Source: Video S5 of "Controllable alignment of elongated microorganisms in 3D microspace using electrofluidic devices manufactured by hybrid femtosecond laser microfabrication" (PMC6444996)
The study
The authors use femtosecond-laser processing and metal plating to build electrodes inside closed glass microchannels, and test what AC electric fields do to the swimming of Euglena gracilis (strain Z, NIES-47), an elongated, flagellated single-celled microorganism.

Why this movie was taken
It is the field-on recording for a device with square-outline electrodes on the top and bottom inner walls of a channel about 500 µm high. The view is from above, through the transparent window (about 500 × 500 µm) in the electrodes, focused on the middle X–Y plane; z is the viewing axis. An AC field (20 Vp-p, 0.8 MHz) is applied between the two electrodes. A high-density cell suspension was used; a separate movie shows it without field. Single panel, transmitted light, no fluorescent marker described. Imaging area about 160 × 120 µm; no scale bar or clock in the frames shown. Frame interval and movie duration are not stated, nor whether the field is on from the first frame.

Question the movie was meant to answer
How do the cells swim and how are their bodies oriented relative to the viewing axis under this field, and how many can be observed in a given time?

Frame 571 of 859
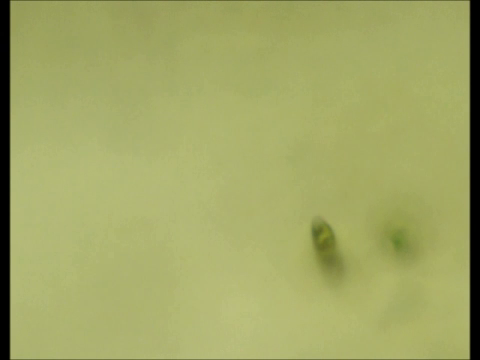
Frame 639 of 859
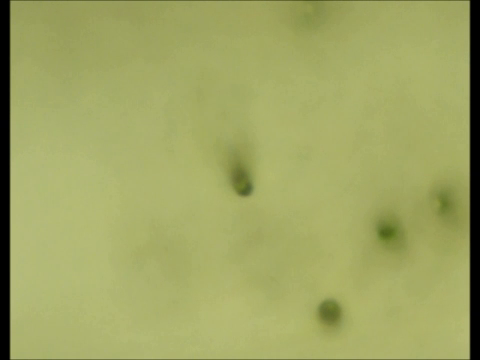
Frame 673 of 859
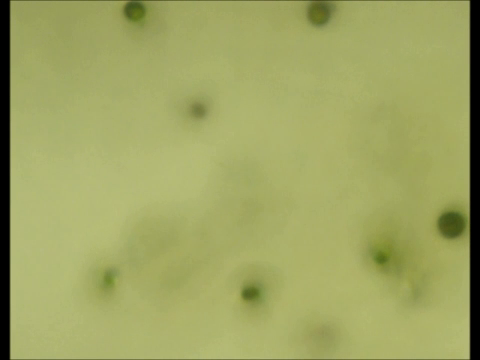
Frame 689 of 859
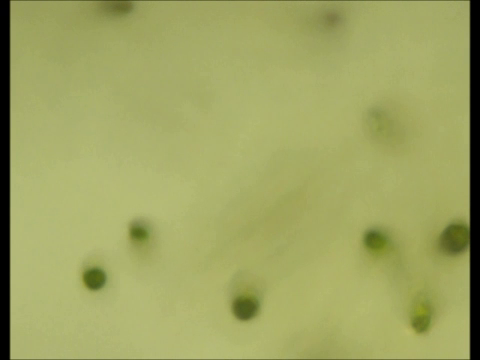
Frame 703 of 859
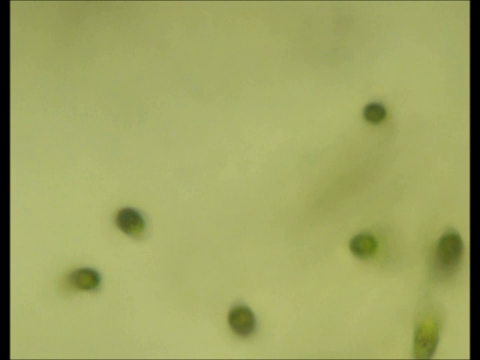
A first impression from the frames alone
A field-aligned cell that barely advances and barely rolls may be sinking rather than swimming. What appears to be one cell goes from point (571-639) to round section (689-733), dark cap (783-815) and smudge (834) over about 260 frames, while neighbours cross in about 30-50. Its slant hardly turns from about 715 to 815. Slow advance together with slow rolling suggests weak or absent flagellar drive with alignment intact, so orientation would not need motility. I speculate that such a cell could be sedimenting. Since it passes in the majority order, that would mean the majority travel downward, giving an internal clue to the unknown vertical direction. Weak swimming fits equally well, and identity is less certain around 662-689, when a neighbour overlaps it.

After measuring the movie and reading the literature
Slow upright Euglena probably swims weakly, not sinking
One field-aligned Euglena takes about six times longer than its neighbours to pass through focus, but two indirect clues suggest it was creeping upward rather than sinking, although neither its flagellum nor the true vertical direction could be seen.

The direction of gravity, a flagellum and an immobilised control are all missing from these movies, so what follows about direction and propulsion is inference from one cell.

Euglena here stand on end along the field and pass through focus lengthwise. The first reader saw one that lingers and suggested it was sinking. The lingering is real: it dwells 286 frames, while 0 of 66 other tracks exceed 100. Identity is weakest at 651-669, where the core pales over a passing neighbour, but frames 673-833 alone still last 160. "Barely rolls" is half right: the slant is steady after about 755, but earlier the tip loops and the tilt swings from lower right to up.

At an inferred 14-15 frames per second the cell advances about 3-4 um/s; a typical majority cell makes about 19. Calculated sinking with published density is 5-8 um/s, so speed alone cannot separate sinking from feeble swimming.

Direction leans against sinking. The cell passes green and bright-cored first, grey last, as do 45 of 66 other tracks; 13 are reversed and 8 ambiguous. The field-off movie shows bright cores on one side of focus and grey smudges on the other. A cell is a converging lens, so under the BX51 named in Methods, if upright and lit from below, this order is upward. Separately, majority-order tracks dwell longer (38 vs 24 frames, p = 0.0004, slow cell excluded), and this survives restriction to low-drift or complete tracks and changes of cut-off. Sinking would slow upward swimmers and speed downward ones, and the implied rate, about 5-6 um/s, matches the calculation.

Some measurements cut the other way. Ambiguous tracks are also short; minority tracks have lower contrast and drift slightly faster, so tilt or selection may contribute. The upward reading needs 8-11 um/s of propulsion, at the bottom of the paper's 10-50 range and far below its 30 um/s means.

The best reading, about two chances in three, is a weak swimmer creeping up. Sinking, with a majority travelling down, is not supported but not excluded. The source shows no such cell or vertical bias in the text, Figs 4-7 or Figs S3-S6, and its passive-torque explanation already allows alignment without motility. Euglena's excess density and gravitaxis are known. A z-calibrated stage and immobilised cells in the same field would decide.

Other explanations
1. Passive sinking of an immotile aligned cell (the reader's idea; about 15%). For: net 2.6-4.3 um/s, more if depth of focus is added, is close to the calculated 4.7-8.2 um/s; the steady slant after 755. Against: needs the 45-of-66 order to be downward, contrary to optical polarity (if the stand is upright) and to the dwell asymmetry; early tip looping.
2. Weak swimming, downward (about 5%). Speed fits only if thrust is almost nil or reversed; same direction objections.
3. Two cells joined near 651-669 (about 10%). For: core pales, halo appears, neighbour overlaps. Against: path continuity; even so 673-833 remains the slowest other passage at 160 frames.
4. Focus or stage drift, duplicated or spliced frames: not supported; no duplicates or cuts, and neighbours cross normally during the same interval.
5. Unusually long or strongly tilted cell: equivalent diameter stays about 21-33 px, which does not explain a 6-fold longer dwell.

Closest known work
Nearest: PMC6444996 (source, opened): same movie; alignment by passive torque, flagellar swimming at 10-50 um/s. Left as new: only the single slow passage (1 of 67) and the order/dwell asymmetry of its neighbours.
PMC9605500 (gravitaxis review, opened by passages): cells denser than water (1.045-1.054 g/mL), up or down gravitaxis depending on age, sedimentation of immobilised cells; no AC field.
PMC8309284 (opened by passages): upward, downward and moderate gravitaxis; dividing cells lose the flagellum and sink; no field.
PMC7528813 (opened by passages): cells unable to beat sediment faster in bulk; no field or single-cell z passage.
PMC6001685 (search abstract only, not opened): electro-orientation from AC-induced charges.
In the searches run, no paper on an immotile Euglena aligned and sinking in an AC field was found.

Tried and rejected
Duplicate/cut check: none. Period search for rolling: dominated by slow looping, and every second frame is missing, so roll is untested. Frame-scale wobble did not separate the slow cell from others and is not evidence of beating. Static-cell search in S2 by median image gave mostly streaks of passing cells; crops show aligned cells of varied speed but no secure motionless one, and the search was not validated on a known motionless cell. Swap scenario tested by splitting the track at 651/673: still slow, same order. Dwell asymmetry rechecked without the slow cell, by drift, by completeness and by greenness cut: survived.

